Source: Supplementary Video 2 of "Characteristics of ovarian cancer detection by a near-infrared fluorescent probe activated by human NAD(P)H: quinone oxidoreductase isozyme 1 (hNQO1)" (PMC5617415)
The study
The authors compare two probes that become fluorescent when an enzyme acts on them, Q3STCy (enzyme hNQO1, near-infrared light) and gGlu-HMRG (enzyme GGT, green light), for finding peritoneal metastases of ovarian cancer in mice.

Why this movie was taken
It belongs to the ex vivo test of sprayed probe. A subcutaneous tumour of human SHIN3 ovarian cancer cells and a piece of small bowel were removed from nude mice and sprayed with 10 µl of 100 µM probe. Left: tumour; right: small intestine, marked by asterisks. Green shows the fluorescence signal, which the methods describe as spectrally unmixed from autofluorescence. Images were taken before spraying and every 1 min up to 60 min after (61 frames). No clock or scale bar is visible.

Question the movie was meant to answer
How does fluorescence change over time after spraying, in the tumour and in the small intestine?

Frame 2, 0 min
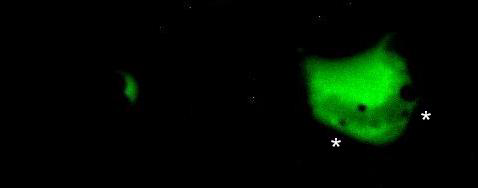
Two excised tissues lie side by side: a tumour grown from human SHIN3 ovarian cancer cells and, marked by asterisks, a piece of mouse small bowel. Cut off from blood flow, they can receive probe only by diffusion from the sprayed surface, but their enzymes should keep working for a while. The probe is almost certainly gGlu-HMRG, because the paper's other movie, filed first and shown differently, takes the place of the Q3STCy video. GGT on the outer face of the plasma membrane is then the switch. GGT normally starts glutathione breakdown by removing its γ-glutamyl group; cutting the same group from the probe releases fluorescent HMRG, which is known to collect in lysosomes (PMC6290796). Rising signal reports enzyme activity combined with probe delivery.

This is probably the first image after spraying, although its nominal time is 0 min: the frame before it shows neither tissue, only background noise. The bowel's broad glow therefore arrived with the spray and is not autofluorescence left over from the unsprayed wall. It could be the weak signal of uncut probe in the liquid film, traces of HMRG, or wetting that upsets the unmixing. The tumour shows only a small crescent, and four dark spots interrupt the bowel's glow, perhaps where droplets sit.

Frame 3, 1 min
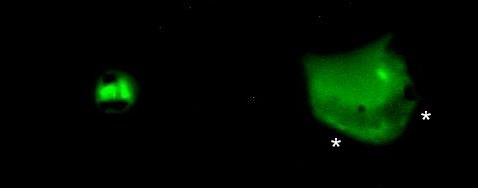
The tumour probably begins converting the sprayed probe within this first minute: signal that was confined to one crescent now spans much of its rounded face. So fast an onset suits GGT, which faces outward and can cut γ-glutamate from gGlu-HMRG before the probe enters a cell. SHIN3 cells are known to activate this probe strongly (PMC5503628). Fluorescence from the fresh probe drop could also contribute, so a continued rise would be better evidence of enzyme turnover. The sharp-edged dark patches in the tumour are probably droplets or wet-surface glare that upset the unmixing, not enzyme-free tissue.

The bowel dims almost everywhere to about 70% while keeping its pattern, apart from one small bright focus that could be local conversion or pooled probe. Enzymes would not reverse the reaction, and fixed background specks far from either tissue dim to a similar degree, so the display has most likely been rescaled. The bowel's apparent fall is therefore not a loss of product, and the tumour's rise is, if anything, understated.

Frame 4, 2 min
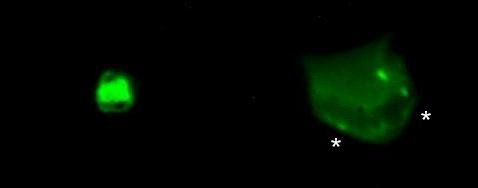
The tumour probably keeps converting probe: signal now fills most of its central face, brighter and more continuous than a minute ago. A fixed background from the fresh drop would not by itself build up like this, so the second rise favours enzyme turnover, although spreading liquid could contribute. The core looks close to display saturation, so its true rate cannot be read. The dark patches have shrunk or filled in, too fast for tissue to change, which supports droplets or glare over enzyme-free areas.

The bowel wall dims again, to a little under 60% almost uniformly across its surface, and faint specks outside both tissues fade too. Another rescaling of the display explains this better than biology, and it cannot account for the tumour's rise, which runs the other way. The first focus stays bright against this decline, and smaller ones appear at the margin. Cut edges might expose GGT-bearing mucosa, but one new focus sits where a dark spot lay, so probe delivered in a droplet is at least as plausible. Broad conversion by the bowel is not evident.

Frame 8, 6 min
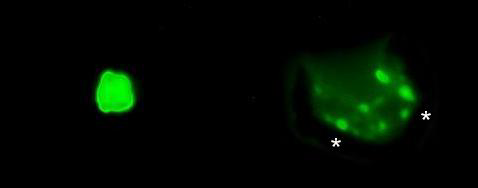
The tumour most likely goes on converting probe until product covers almost its whole visible surface. The dim end bands fill gradually from 3 to 6 min, and a strip along the base is still slightly dimmer at 6 min. The bright plateau elsewhere reflects display saturation, so it does not show that enzyme or substrate has run out. Because the bands filled gradually, delayed wetting or slower local conversion now explains them at least as well as glare.

The bowel now separates into two behaviours. Its broad background falls only a little further and levels off by about 5 min, while foci at fixed sites brighten and enlarge, joined by new ones from 3 to 4 min. Such steady, local growth looks like real product. Four of these foci lie where the four dark spots lay just after spraying, so droplets probably set where conversion started by delivering more probe there. Enzyme-active or exposed mucosa could add to this; GGT is known to sit mainly in brush-border membranes (PMC6009901). Faint arcs outside the wall from 4 min are probably a fluorescent liquid margin, which would support some product or probe moving in fluid.

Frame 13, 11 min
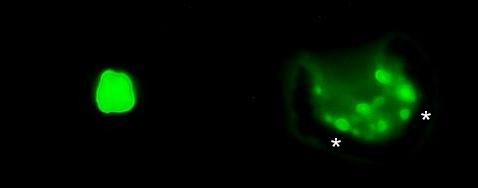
The bowel probably goes on producing fluorescent product, and the signal is no longer confined to discrete foci. Existing foci widen gradually at fixed sites, the weak one near the inner edge strengthens, and the tissue between them brightens along the lower and outer wall. The upper expanse stays dim. This regional contrast argues against rescaling alone.

Product diffusing out of the foci, or slower conversion between them, could fill these gaps; blur from brighter foci may add to it. GGT on the luminal brush border would meet probe only after it crossed the wall or entered through a cut, which could explain the slow rise. Since several foci began at apparent droplet sites, they need not mark enzyme-rich patches. The liquid margin outside the wall also brightens, so some product is probably escaping into the surrounding fluid.

The tumour's core is saturated, but its last dim strip at the base fills in and its bright outline widens slightly. Conversion is therefore probably continuing there, out of sight beneath the saturated core. The bowel's rise still cannot be compared with the tumour's rate.

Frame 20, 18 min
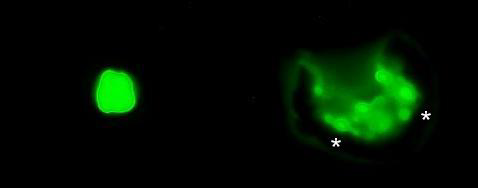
The bowel most likely keeps making fluorescent product, which now accumulates mainly between the old foci. From about 13 min, the lower focus loses its outline as a broad glow grows around it and reaches the central focus, while the two foci on the outer curve become joined. The original bright cores change much less. Blur from brightening foci, which I suggested earlier, is therefore a weaker explanation.

Product simply leaking from the foci should dim them unless it is replaced, and no clear dimming appears, although the brightest core may be near saturation. Continued conversion, with some local diffusion, fits better. The filling is selective: one focus near the outer margin stays distinct and the upper expanse remains dim. Probe access, fluid along folds or local enzyme level could each cause this. Diffuse glow might also come from mucosa deeper in the wall, its light scattered on the way out.

The tumour's core remains saturated and uninformative about rate, but its unsaturated rim still gains a little signal, which suits continued conversion.

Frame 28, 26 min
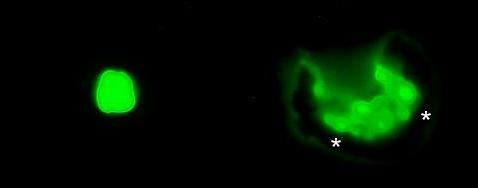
The bowel most likely continues converting probe, with product building up faster between the old foci than within them. The margin focus that I called distinct at 18 min is gradually absorbed into the glow, so its surroundings were slower to brighten, not inactive. By 26 min the central, lower and outer foci form an almost continuous curved band. The lower focus shows again as a small bright point at its original site from about 22 min, now that the glow around it has evened out. Its site has not moved since the first minutes, so the place where conversion started still leads its surroundings.

The band's scalloped inner border stays sharp and in place, and the area inside the curve remains dim, though it gains slightly. Free flow of fluorescent fluid across it should have blurred that border. Outside the wall, in contrast, the liquid margin keeps brightening. The dim area may be mesentery, which lacks mucosal epithelium, or bowel that received little probe.

The evening-out partly reflects bright cores nearing display saturation, so it does not show that their conversion has slowed. The tumour's core remains saturated, and its rim reaches its widest extent around now.

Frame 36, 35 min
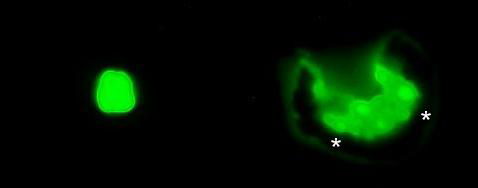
The bowel most likely still gains product, but slowly now, and mostly by levelling out. The tissue between the old foci brightens a little at each step, until the central, lower and outer parts read as one nearly even band and the focus at the outer margin can hardly be told apart. No new sites appear, and the small point marking the old lower focus persists.

The old cores hold their brightness or gain slightly while their surroundings catch up, so the softer look of the central and lower foci comes from lost contrast, not lost product. Only the focus at the outer margin dims, by about 5%. The margin focus is below display saturation, so its product there may be leaking or bleaching slightly faster than it forms; exhausted local substrate is another possibility.

The scalloped inner border still holds, so any spread across it is short-range and within tissue. The liquid margin outside the wall and the narrow limb leading to it go on brightening, a sign that product or probe is probably still reaching the fluid there. The enclosed area remains dim, and the tumour's core stays saturated.

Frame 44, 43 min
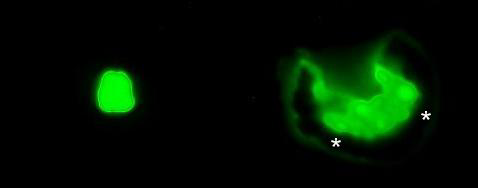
The bowel is close to a plateau along its bright band: over these eight minutes product mostly evens out, with small further gains. The central focus stands out less from its surroundings. The dim gap between the inner-edge focus and the central mass gains, as a faint bridge strengthens along the inner border, and the tissue between the central and lower foci also brightens. Slow conversion or short-range diffusion from neighbours would fit. No new foci appear, and the scalloped border nearby holds.

Loss begins at two places. The upper enclosed area, which had slowly brightened until about 35 min, now dims by roughly 10%. The tumour's interior remains saturated, but from about 37 min its bright outline draws in, mainly along the sides. Its faint surrounding halo does not shrink with it, so loss of edge signal, through bleaching or product leaving, fits at least as well as shrinkage. HMRG signal is known to fade from excised SHIN3 tumours once free probe is removed (PMC5503628). A thinning or drying liquid film could dim the enclosed area, yet the liquid margin outside the bowel still brightens on its inner-edge side.

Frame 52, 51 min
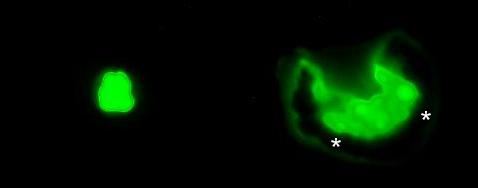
The bowel's bright band has essentially reached its plateau: product made earlier stays where it is, and little more builds up. The central mass keeps its pattern, the bridge to the inner-edge focus gains only slightly, and no new focus appears. Remaining conversion may be roughly balanced by bleaching or product loss, or accessible probe may be nearly used up; brightness alone cannot separate these.

The enclosed area behaves differently and loses signal clearly, about a fifth in its upper part, while the narrow limb beside it and the liquid margin beyond keep brightening. A global display change or uniform bleaching would not move neighbours in opposite directions. A liquid film thinning over the enclosed area and carrying product to its margins is a plausible, untested explanation.

The tumour's saturated region draws in along the upper flanks, and by 51 min it has a waist and a shallow notch at the top, while its base hardly moves. The faint outer halo keeps its size, so the outline traces a falling brightness level more likely than a shrinking surface, although uneven drying cannot be excluded. The tumour's interior remains saturated and says nothing about whether conversion continues.

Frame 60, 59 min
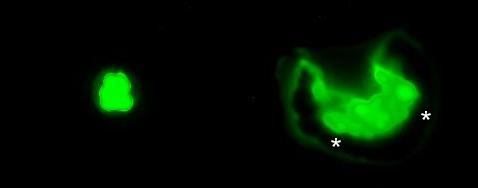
The bowel's bright band stays at its plateau: the central and inner-edge foci and the tissue between them hold their brightness almost unchanged. Product there is either retained in cells or replaced as fast as it is lost.

Loss is now strong but regional. The upper enclosed area dims by more than a third in these eight minutes, and the outermost edge of the bowel near the margin focus dims slightly. The limb beside the enclosed area still brightens. This pattern argues against a display change or uniform bleaching. A thinning liquid film, with its product lost or drawn to the edges, would fit; tissue holding product in cells would then outlast it. No bright-field image is available to test this.

The tumour's saturated outline keeps drawing in, with a deeper waist and top notch and a slightly narrower body, while its faint halo stays as wide. Loss of signal from its edge therefore continues, with shrinkage less likely.

Over the hour, the tumour lit up within minutes, whereas the bowel brightened slowly and regionally. This suits faster conversion in tumour, but saturation, uneven spraying and early display rescaling prevent a quantitative comparison of enzyme activity.

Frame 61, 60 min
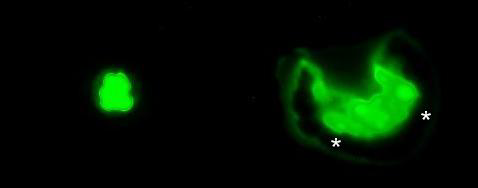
Neither tissue visibly changes in this last minute, so the bowel's bright band ends at its plateau, with any new conversion too small to see or offset by loss. The central, lower and inner-edge foci keep their positions and brightness, and the dimmer bridge between them and the scalloped inner border also hold. Product therefore stays local on this time scale, either held in cells or moving too slowly through the tissue to see.

One minute is too short to show whether the enclosed area's decline has stopped; it is already so dim that little remains to lose.

The tumour keeps its waist and top notch without a clear further step, and its saturated interior still hides whether its enzyme is active. The supported contrast remains timing: tumour signal rose within minutes, while the bowel's built up regionally over tens of minutes.

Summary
Both tissues are cut off from blood flow, so their cells can receive probe only from the sprayed surface. Fluorescence then reports enzyme conversion combined with probe access and product retention. The probe is almost certainly gGlu-HMRG: GGT on the cell surface releases fluorescent HMRG, which is known to collect in lysosomes (PMC6290796).

The frame before nominal 0 min shows neither tissue and is probably the pre-spray image, so the labelled times may run up to a minute early. The SHIN3 tumour is almost dark at 0 min, lights up across much of its face by 1 min, and nears display saturation over most of its surface by about 4–6 min. Its rim gains signal until about 26–30 min. From about 37 min its bright outline draws in while its faint halo keeps its size, so loss of edge signal is likelier than shrinkage.

The bowel's broad first glow arrives with the spray, so it is not leftover autofluorescence; its fall to 2 min is mostly display rescaling. Foci grow at fixed sites by 6 min, and from about 11 min signal builds between them. They form a nearly continuous band by 26 min, which levels out by about 43–51 min and then holds. The enclosed area gains slightly until about 35 min and then loses more than half its signal by 60 min, while the liquid margin and a narrow limb beside it brighten.

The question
The movie answers the question partly. The tumour brightens within minutes (0, 1, 2 and 6 min) and then stays saturated except at its retreating edge. The bowel's signal rises regionally over tens of minutes (6, 11, 26 and 43 min), and its band changes little to 60 min. Bowel is therefore not negative: its late signal is substantial, so contrast with tumour is probably best early. In related work from the same group, small intestine did not change over 30 min after 100 µM gGlu-HMRG (PMC5239463), so this piece may be unusually exposed or heavily wetted.

The movie cannot give rates or a tumour-to-bowel ratio. The tumour is saturated, the display rescales in the first minutes, spray coverage is unknown, and there is no unsprayed or inhibitor control. GGT is the expected enzyme, but these frames do not prove that it makes the signal. In the paper's other movie, with the other probe and different tissue pieces, the bowel keeps rising to the end and the tumour outline does not draw in. Late loss is therefore not common to both recordings.

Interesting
1. All four clear dark spots on the bowel at 0 min become foci by 6 min. Droplets already present, delivering more probe there, would explain both. Confidence in the match is high, in the cause moderate. Raw spectra, a bright-field image just after spraying and histology of marked foci would test this.

2. Bowel signal fills a scalloped band while the enclosed area stays dim and later fades. This could reflect enzyme-bearing mucosa beside mesentery or a thinning liquid film, or uneven probe access. Confidence in the pattern is high, in the cause low. Everted or opened bowel given an even probe bath, with and without a GGT inhibitor, followed by enzyme staining of sections, would separate these.

3. The tumour's outline develops a waist and top notch by 60 min while its base hardly moves and its faint halo does not shrink. Local product loss or bleaching fits better than drying; confidence is moderate to low. Unsaturated imaging with matched bright-field, comparing humid and dry chambers and low and high light exposure, would tell them apart.

